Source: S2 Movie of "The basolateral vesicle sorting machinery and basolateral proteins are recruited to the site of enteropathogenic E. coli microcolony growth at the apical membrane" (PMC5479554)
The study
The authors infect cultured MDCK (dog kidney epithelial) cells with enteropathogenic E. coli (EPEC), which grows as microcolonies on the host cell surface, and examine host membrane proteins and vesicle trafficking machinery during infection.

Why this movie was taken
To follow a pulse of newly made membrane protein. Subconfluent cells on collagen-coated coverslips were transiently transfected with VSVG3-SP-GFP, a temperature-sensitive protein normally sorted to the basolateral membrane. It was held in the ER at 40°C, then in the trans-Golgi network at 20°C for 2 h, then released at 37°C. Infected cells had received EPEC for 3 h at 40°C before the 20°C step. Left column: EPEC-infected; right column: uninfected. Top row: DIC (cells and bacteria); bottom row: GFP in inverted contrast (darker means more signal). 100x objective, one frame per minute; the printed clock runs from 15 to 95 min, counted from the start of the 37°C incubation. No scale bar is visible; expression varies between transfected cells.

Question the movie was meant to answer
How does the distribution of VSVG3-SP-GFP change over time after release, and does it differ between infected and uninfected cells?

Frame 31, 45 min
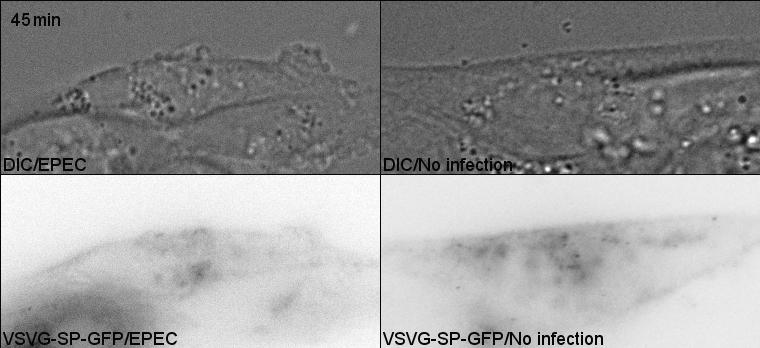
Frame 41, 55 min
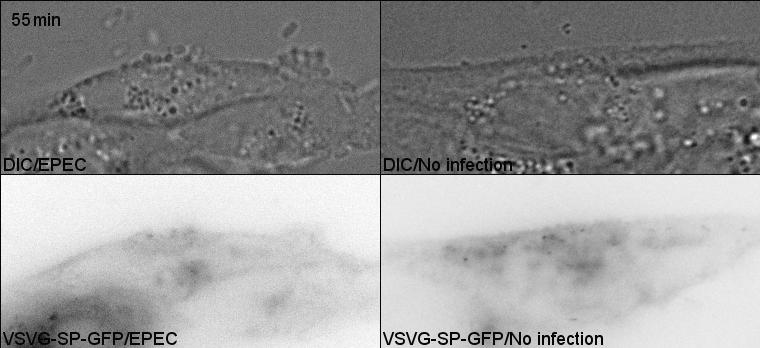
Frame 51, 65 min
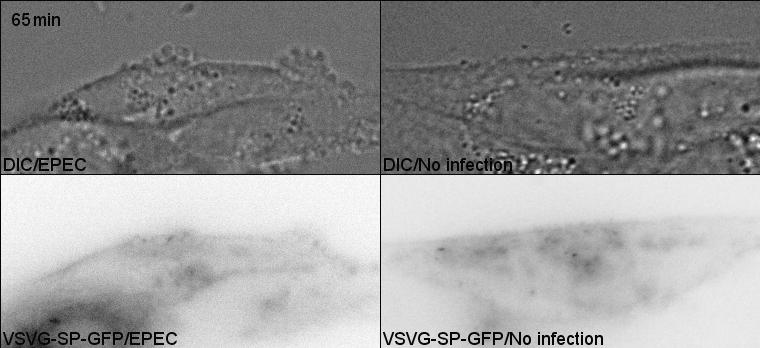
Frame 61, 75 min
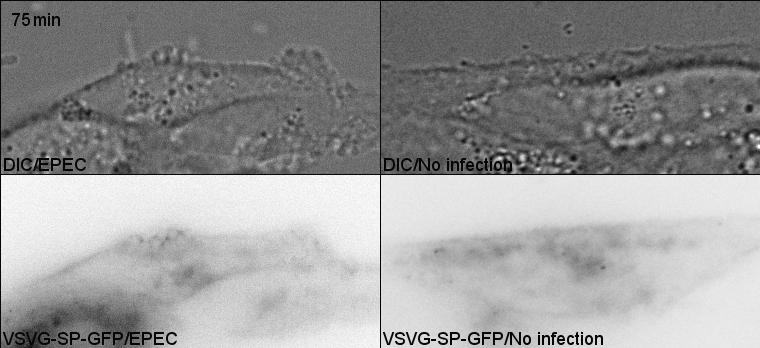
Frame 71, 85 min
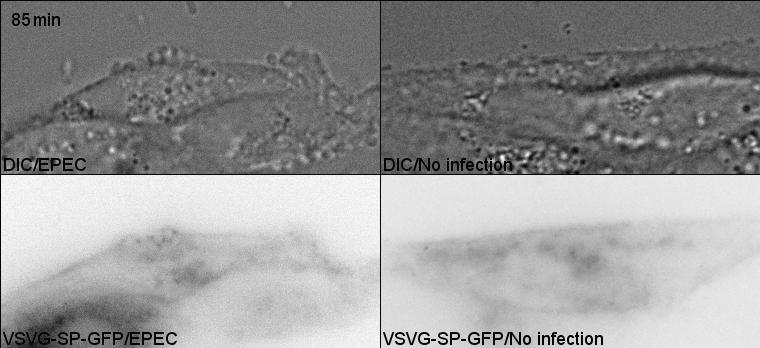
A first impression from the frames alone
VSVG3-SP-GFP becomes clear at the bacteria late, after the main carrier wave seen in the uninfected cell. Spots and short arcs appear beneath the row around 41-43 min and become distinct only from about 68 min. In the uninfected cell the dense store disperses mostly before 28 min and puncta thin from about 35 min. Direct TGN-to-bacteria delivery would be expected to peak with carrier release. A lag fits cargo that first reaches plasma membrane and is then gathered, by lateral trapping or by endocytosis and recycling or transcytosis toward the bacteria. Slow TGN export in this infected cell, gradual membrane folding, or focus drift could also give the lag. The two timings come from different cells.

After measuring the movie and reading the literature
Late cargo at bacteria: mostly a slower cell
In the one infected cell that could be timed, a newly made protein becomes visible beneath attached bacteria late mainly because that cell releases its internal store later than the comparison cell; the small remaining delay cannot show which route the protein took.

This rests on one infected cell; route could not be tested, since there is no surface label, bleaching, z-stack or membrane dye.

The reader saw VSVG3-SP-GFP become clear beneath attached EPEC well after the uninfected cell had dispersed its store, and suggested that it arrives indirectly, via the plasma membrane or endosomes.

The late sharpening is real. Spots beneath the row go from about two per frame before 35 min to four at 40-45 and five to six at 65-75 min; the bacteria-free edge never shows one above threshold. Display rescaling and rising haze exist but do not make spots. The onset is earlier than stated: one spot is well above the free edge by 20 min and travels with the row.

The clock is the main problem. The uninfected store half-disperses at 23 min, this infected cell's own store at 34 min. Timed against its own store, the lag of the spots falls from 13 to 6 min and of granularity from 17 to 9-10 min, and the mean row signal shows about none.

Several measurements limit this. Mean row signal is not specific to bacteria: it does not rise relative to the cytoplasm just beneath. The specific measures, spots and granularity, still trail and peak near 73 min, when some 80% of the store's fall is done; after 40 min they follow the store only weakly to moderately (r 0.29 and 0.52). Store contrast reports compactness rather than export, and the store region's mean rises. A second, weak infected-field store half-falls only at 75 min. So a short delay remains. Transit time, or bacteria settling from a raised cluster into the imaged row as DIC shows, could account for it; that is inference.

The source paper prints the late sharpening of this same cell in Fig 5B. Its Fig 5C, from 25 infected and 25 uninfected cells, rises steadily without a visible lag, and its text reports slight accumulation at 10 min, clear accumulation at 20 min and recruitment to at least 95 min. The S6 image was unavailable. In the passages read it does not time colony against store within a cell; that comparison, in one cell, is all that is new here.

EPEC is known to draw recycling and transcytotic cargo to attachment sites (PMC6615643), so an indirect share stays possible, about 20%. The lag does not establish it, nor does this movie prove direct delivery or show that infection slows TGN exit.

Verdict: observation partly confirmed, interpretation not supported, low interest.

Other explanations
1. Surface first, then lateral trapping or endocytosis/recycling/transcytosis, contributing materially to the late spots (about 20%). For: spots trail the own store by 5-8 min and increase to about 73 min; EPEC recruits recycling cargo this way. Against: a spot by 20 min; the paper's fixed cells show signal from 10-20 min. No surface label.
2. Bacteria settling or membrane folding coming into the plane as the main cause of the arcs (about 15%). For: DIC rearrangement; mean signal does not rise relative to deeper cytoplasm. Against: granularity and DIC texture correlate 0.40, and their 5-min changes -0.19. No membrane dye, so not excluded.
3. Haze or display scaling, or whole-field focus drift (about 5% together): scaling and haze are shown but do not make spots, and droplet sharpness is steady.
4. Infection slows TGN exit: a possible reason for the slow store, not tested. Stores half-fall at 34 and 75 min in the infected field against 23 min in one uninfected cell; cell variation or warming differences are as likely.

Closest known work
Nearest: PMC5479554 (source; opened): same cell and data; late arcs shown in 5B, population rise in 5C, early onset in S6. What is left as new is only the own-store clock in one cell.
PMC6615643 (opened in passages): EPEC EspF/Map recruit early and recycling endosomes with TfR, integrin and aquaporin cargo, raise endocytic turnover and transcytosis; photoconverted perinuclear Rab11a followed to microcolonies. Same: the proposed indirect route, already shown for recycling cargo. Different: not newly made, TGN-synchronised cargo.
PMC3167913 (opened in passages): cell-surface nucleolin gathered into EPEC microcolonies. Different cargo, no biosynthetic pulse.
PMC4336558, PMC5013874 (abstracts only): EspG impairs recycling. PMC7014222 (abstract only): aPKC at pedestals precedes junction disruption. None of these three opened.

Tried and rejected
Raw grey levels across all frames (frames 1 and 81 scaled differently, haze rising). Wide-disc store measure (uninformative). Second infected-field store as a clock (weak, half-fall 75 min, lags at the limit of the search range). Row mean as a bacteria-specific measure (not specific once compared with deeper cytoplasm). Free edge alone (half-time depends on window). Uninfected edge (signal falls while geometry changes). Spot tracks B, C, D before 35 min (merge backwards into the same maxima). First lag-robustness script failed and was rerun. Searches for a published EPEC VSVG lag or export delay found nothing closer.

